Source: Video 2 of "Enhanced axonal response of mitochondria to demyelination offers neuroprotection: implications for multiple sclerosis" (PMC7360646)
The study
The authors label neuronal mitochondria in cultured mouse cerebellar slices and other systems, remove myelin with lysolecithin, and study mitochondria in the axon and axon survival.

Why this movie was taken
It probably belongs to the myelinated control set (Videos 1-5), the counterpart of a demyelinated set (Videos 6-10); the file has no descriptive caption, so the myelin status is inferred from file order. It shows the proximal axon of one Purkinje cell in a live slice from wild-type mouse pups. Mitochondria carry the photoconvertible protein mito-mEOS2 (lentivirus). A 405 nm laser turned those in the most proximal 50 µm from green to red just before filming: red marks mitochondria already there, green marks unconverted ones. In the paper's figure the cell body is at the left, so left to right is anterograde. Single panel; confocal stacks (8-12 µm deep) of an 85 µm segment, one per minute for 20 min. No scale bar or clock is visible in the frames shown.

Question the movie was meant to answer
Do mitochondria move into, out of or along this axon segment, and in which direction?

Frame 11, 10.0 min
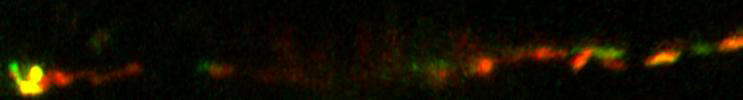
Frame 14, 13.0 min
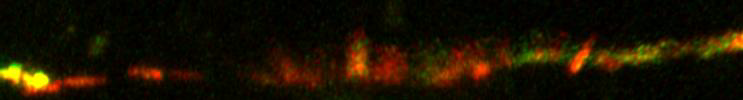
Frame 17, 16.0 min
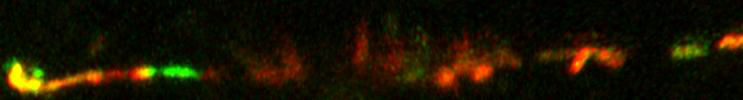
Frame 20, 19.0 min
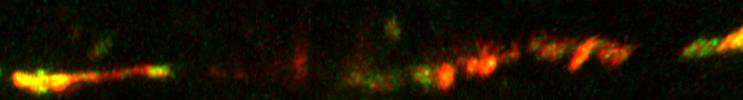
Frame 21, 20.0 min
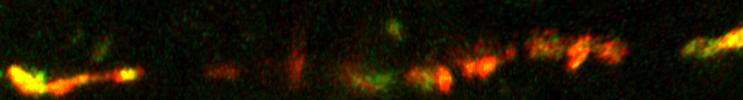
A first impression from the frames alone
The resident chain keeps a mixed signal after the unconverted newcomer has left. Seen: the proximal chain is thin, dim and almost purely converted at 10-14 min. Unconverted signal spreads along it at 15 min and a bright unconverted mitochondrion leaves its tip at 16 min. From 16 to 20 min the proximal chain is brighter and contains both forms, although the outer part of the chain looks mainly converted again. This qualifies the earlier reading that newcomers pass without lasting mixing. Inference: a brief fusion may have passed some unconverted matrix protein to the resident, or a mixed mitochondrion from the soma-end pool was drawn out over it. Both forms brighten together, which favours added material or better focus over pure exchange. From other cells, transient fusion with partial matrix exchange is known.

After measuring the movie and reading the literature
Mixed-colour mitochondrial strand stays after a newcomer leaves
In one axon, after a newly arrived green mitochondrion had passed, the stretch of mitochondria nearest the cell body carried both old (red) and new (green) label until the film ended; whether a two-coloured strand slid in from the cell-body end or a resident fused with new material could not be settled.

Untested first: the claims about strand identity and fusion need single z planes, filming every second or two, and a fusion block. None can be run on these minute-interval projections. Everything below is one axon and one main event.

Did the old mitochondria next to a Purkinje cell body keep new label after a newcomer had passed? That place in the axon did. From 10 to 14 min the stretch beyond the compact cluster was thin and almost pure red, with green/red 0.21-0.26 in unsaturated pixels. At 15 min it filled with green (1.0-1.35), at 16 min a nearly pure green mitochondrion lay beyond the tip, and from 16 to 20 min the proximal stretch held 0.38-0.46, in 5 of 5 frames. The outer chain stayed at 0.15-0.23 in the same frames. Saturation, gain and focus alone do not explain that. A second green-rich body reached the tip at 19-20 min, so only 17 and 18 min are strictly free of a newcomer.

The cause is less secure. A green donor mixing with a resident should add green and no red, yet both rose. This is weak evidence, because the outer chain and distal controls also brightened. The mixed stretch runs out of the yellow cluster and gives way to red within a short distance. The same stretch had been mixed at 5-8 min and was red again at 10 min, after a mixed rod was gone; label does not un-mix, so that organelle must have left. I lean to a two-coloured strand from the cluster (50%) over fusion of the resident in place (38%). Against my reading: the strand's ratio is below the cluster's, cluster and chain green do not trade off, and the extension was not watched. The two readings overlap, since the strand's colour may itself come from fusion. Overlaid strands remain possible.

Two of five other movies show a lasting ratio rise: MOESM8's soma-side chain and one window in MOESM4, where two other windows spike and return. None repeats the whole sequence.

The paper says newcomers sometimes co-localised with stationary mitochondria, 'presumably fused', with no ratio in the passages read. Fig. 1e x seems, by eye, to be this movie's green kymograph, which makes it a demyelinated axon. Movers fusing with stationary neuronal mitochondria are already published, nearest in PMC3368829 and PMC4705540. What is left as new is only the setting. The observation is real; its meaning is a modest, unproved instance of a known process.

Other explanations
A. True matrix mixing: the resident at x45-95 fused with the newcomer or a cluster body and kept its label. About 38%. For: an intermediate ratio between resident (0.22) and cluster (0.7-1.06), as mixing gives; mostly coincident red and green cross-profiles; MOESM8 shows an abrupt lasting change. Against: red also rises (weakened by the brightening); ratio graded rather than flat in some frames (frame 19: 0.58 to 0.37), unlike one equilibrated matrix; the earlier episode reversed. It overlaps the preferred reading, since the strand may itself be a fusion product.
B. Two separate strands, red and green, overlaid below resolution in the projection. About 10%. For: colours laterally displaced at frame 16, by up to 2 px over the proximal stretch and more beyond it; some offsets of 2-3 px in frames 17-21. Against: mostly one ridge of matching width. Cannot be excluded without z planes.
C. Saturation, bleed-through, focus or gain alone. About 2%. Against: unsaturated ratio nearly doubles while the outer chain in the same frames stays at baseline.

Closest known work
Nearest: PMC3368829 (opened, passages): mitoKaede in cultured spinal motor neurons; a moving mitochondrion fuses with a stationary one within 30 min, red/green ratio as mixing readout, extensive mixing by 18-24 h. Same: photoconvertible matrix label, residents gain unconverted label. Left as new: only the setting, i.e. a Purkinje axon in a slice with a soma-end cluster and a reversible mixed stretch, in one axon.
PMC4705540 (opened, passages): fly axons; bleached stationary mitochondria abruptly regain matrix GFP as movers pass, 17 of 23 by combined fusion and fission. Same: content left by a passing mover. Differs: one colour, fly, counted.
PMC7478960 (abstract only): tubules pulled out by KIF5B in human cells; possible analogue.
PMC8216566 (abstract only): model of exchange between stationary and motile pools.
PMC2771091 (EMBO 2009 kiss-and-run): not in the open collection, unread.

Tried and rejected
Saturation as cause (unsaturated ratios still rise). Focus or gain alone (outer chain brightens without a ratio change); brightening as the source of the red gain was NOT rejected. Blur from the saturated cluster (raised ratio reaches x92). Transfer balance between cluster and chain (no anticorrelation; weak test because clipped). Other movies: MOESM8 x45-75 rises from 0.27-0.34 to 0.41-0.57 and stays while its bulb stays 0.28-0.30; MOESM4 x205-270 goes from 0.29-0.31 to 0.46-0.51 in frames 17-21, whereas x350-380 and x540-590 spike and return to about 0.2. These are fixed windows, so organelle identity is not proved there either. Myelin status of MOESM7 and 8 not established.

